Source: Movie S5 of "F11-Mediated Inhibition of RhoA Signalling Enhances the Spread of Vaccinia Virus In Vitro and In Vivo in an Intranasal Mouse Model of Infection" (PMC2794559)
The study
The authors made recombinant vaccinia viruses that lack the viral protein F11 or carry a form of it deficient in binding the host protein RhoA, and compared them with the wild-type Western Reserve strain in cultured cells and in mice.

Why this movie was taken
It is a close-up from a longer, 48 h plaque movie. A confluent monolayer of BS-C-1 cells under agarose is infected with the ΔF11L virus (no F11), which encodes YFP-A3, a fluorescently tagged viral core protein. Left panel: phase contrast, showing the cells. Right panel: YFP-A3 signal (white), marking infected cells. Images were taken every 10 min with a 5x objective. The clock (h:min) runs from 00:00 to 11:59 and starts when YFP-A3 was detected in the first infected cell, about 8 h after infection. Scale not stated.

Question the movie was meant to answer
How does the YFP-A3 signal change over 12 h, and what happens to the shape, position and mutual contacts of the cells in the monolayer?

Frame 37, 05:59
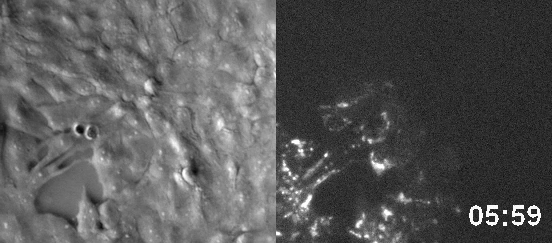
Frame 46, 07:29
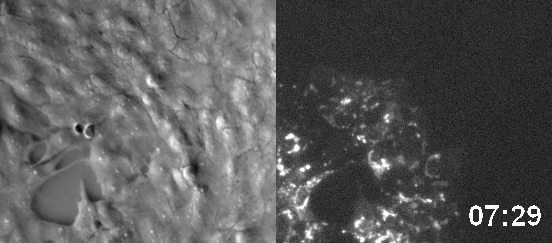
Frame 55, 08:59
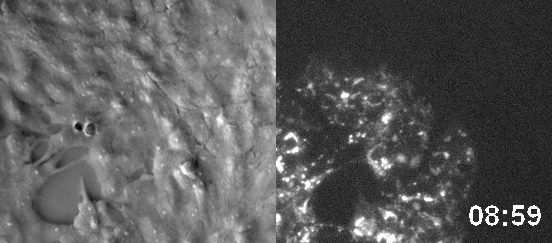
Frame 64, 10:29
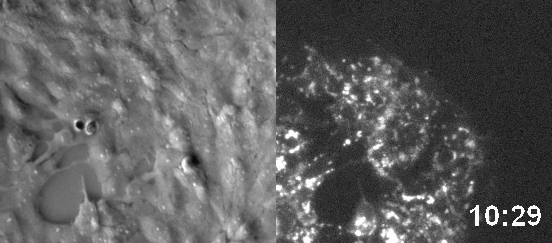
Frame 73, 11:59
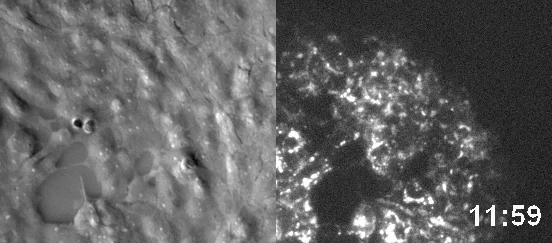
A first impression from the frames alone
Retraction and viral spread uncouple: the hole nearly stops growing while late expression keeps advancing. Seen: the first two cells stop separating at about twice their starting distance by about 06:29 and the hole nearly stops widening after about 07:00. The labelled patch keeps enlarging, and most newly labelled cells stay packed for hours. The first two cells, in contrast, began to part within about an hour of visible late signal. Inference: late expression alone is not enough to open the sheet without F11. A weak spot, such as the tiny oval present at the start, or local tension may be needed.

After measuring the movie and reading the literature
One early hole stops growing; infection keeps spreading
In one patch of cells infected with a vaccinia virus lacking the F11 protein, the gap beside the first infected cells stopped growing after about seven hours while infection spread on through cells that mostly stayed joined, as the paper broadly says.

What is untested comes first. There is one ΔF11L plaque (S2 is the same plaque as S5), no ROCK or laser-gap test and no junction marker. Cause and mechanism are therefore inference.

The described behaviour is real in this plaque. The first two labelled cells part from 38.5 to about 85 px and stop at about 06:29-06:59. The hole between them grows at 326, then 225, then 21 px/h and ends 3% larger than at 06:59, while the labelled patch gains 78%.

Do labelled cells farther out open later? Mostly not. Of 33 cell-sized tiles labelled by frame 49 in S5, 2-4 show a new gap 4 h later; the same measure finds 6-7 of 20 in F11-VK and 19-20 of 29 in wild type. In the 48 h movies, of tiles joining the patch at 12-36 h, 0-2 of 296 show a gap 12 h later, against 45-66 of 256 (F11-VK) and 118-178 of 615 (wild type); for early ΔF11L tiles it is 4-7 of 45. The S2 main hole stays near 500 px² from 12 to 48 h. So the reader's main refutation test, retraction at the same delay farther out, came out in the reader's favour.

Results against a simple F11 story also exist. The largest F11-VK gap peaks at frame 43 and then shrinks from 2484 to 716 px, so arrest of a gap is not special to loss of F11. Hole share falls with time in all three plaques. The wild-type close-up grows from 1,325 to 21,941 px, but its sheet was already open at time zero, so it is not matched.

The need for a weak spot stays undecided. A second gap opens at about frame 40, but a crevice and a cleft precede it, and the timing of late label around it depends on threshold. It neither proves nor excludes a weak spot.

The source paper states the result in words: some adhesion loss at the initial site, no contraction or appreciable migration, continued linear spread. Figure 4A shows this hole, about equal at 8 and 12 h, and Figure 3B its persistence. The S5 caption's "maintain cell-cell adhesion" is slightly too strong, but the main text allows for the hole. Later work ties F11 to ROCK-driven contraction of single cells, which makes poor gap opening without F11 expected; applying it to this sheet is inference.

Verdict: a real plateau that adds a time course and counts from one plaque to a published statement. Low novelty.

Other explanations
(a) A weak spot chose the site of the first hole: for, a small oval present early and few gaps, clustered near the centre; against, nothing decisive. About 45%. My earlier counter-argument, a new second gap, is weaker than I wrote: a dark crevice is already beside that site at frame 31 and a cleft is visible by frames 36-38, so it does not exclude a weak spot. (b) Outer cells retract later with the same delay: counts against it, 0-2 of 296 late tiles in S2; about 5%. (c) Growth stops by mechanical balance, crowding or agarose: untested; the F11-VK plateau makes a general cause more likely; about 40%, compatible with the main explanation. (d) The starting state differs: the WR close-up already has a large opening at time zero, so its growth is not a matched control. (e) Artefact of drift or display: two independent measures agree; about 3% for the plateau. Glow can hide small late gaps in S2; raising the threshold still gives only 2 of 296.

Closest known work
Nearest, opened: PMC2794559 (source), same plaque, local early adhesion loss in an otherwise intact ΔF11L sheet with continuing spread; what is left as new is only the time course and tile counts. PMC5425256 (opened, passages): F11 is required for ROCK-mediated contraction through RhoC/RhoD, ΔF11L cells do not contract; single-cell early contraction, not sheet gaps. PMC3877188 (opened, passages): F11 aids myxoma spread; no gap kinetics in the passages read. PMC13705586 (abstract only, not opened): VGF promotes motility and spread. PMC3187608 (abstract only, not opened): vaccinia spreads faster than replication allows.

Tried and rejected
Intensity-flood segmentation leaked and was dropped. A fixed-threshold hole count made the S2 main hole shrink to 44 px²; locally scaled thresholds and phase views show it stable. Withdrawn from my first version: that the second gap arises where nothing was visible and with a short known delay. It lies at about x143,y170, roughly 120 px from the tracked first cell at that time, not 80; a cleft precedes it; the YFP onset of its border cells moves with threshold from frames 26-36 to 42-44, so order and delay are unresolved. Per-cell delay was not measured because cell borders are not resolved at 5x; tiles stand in for cells.

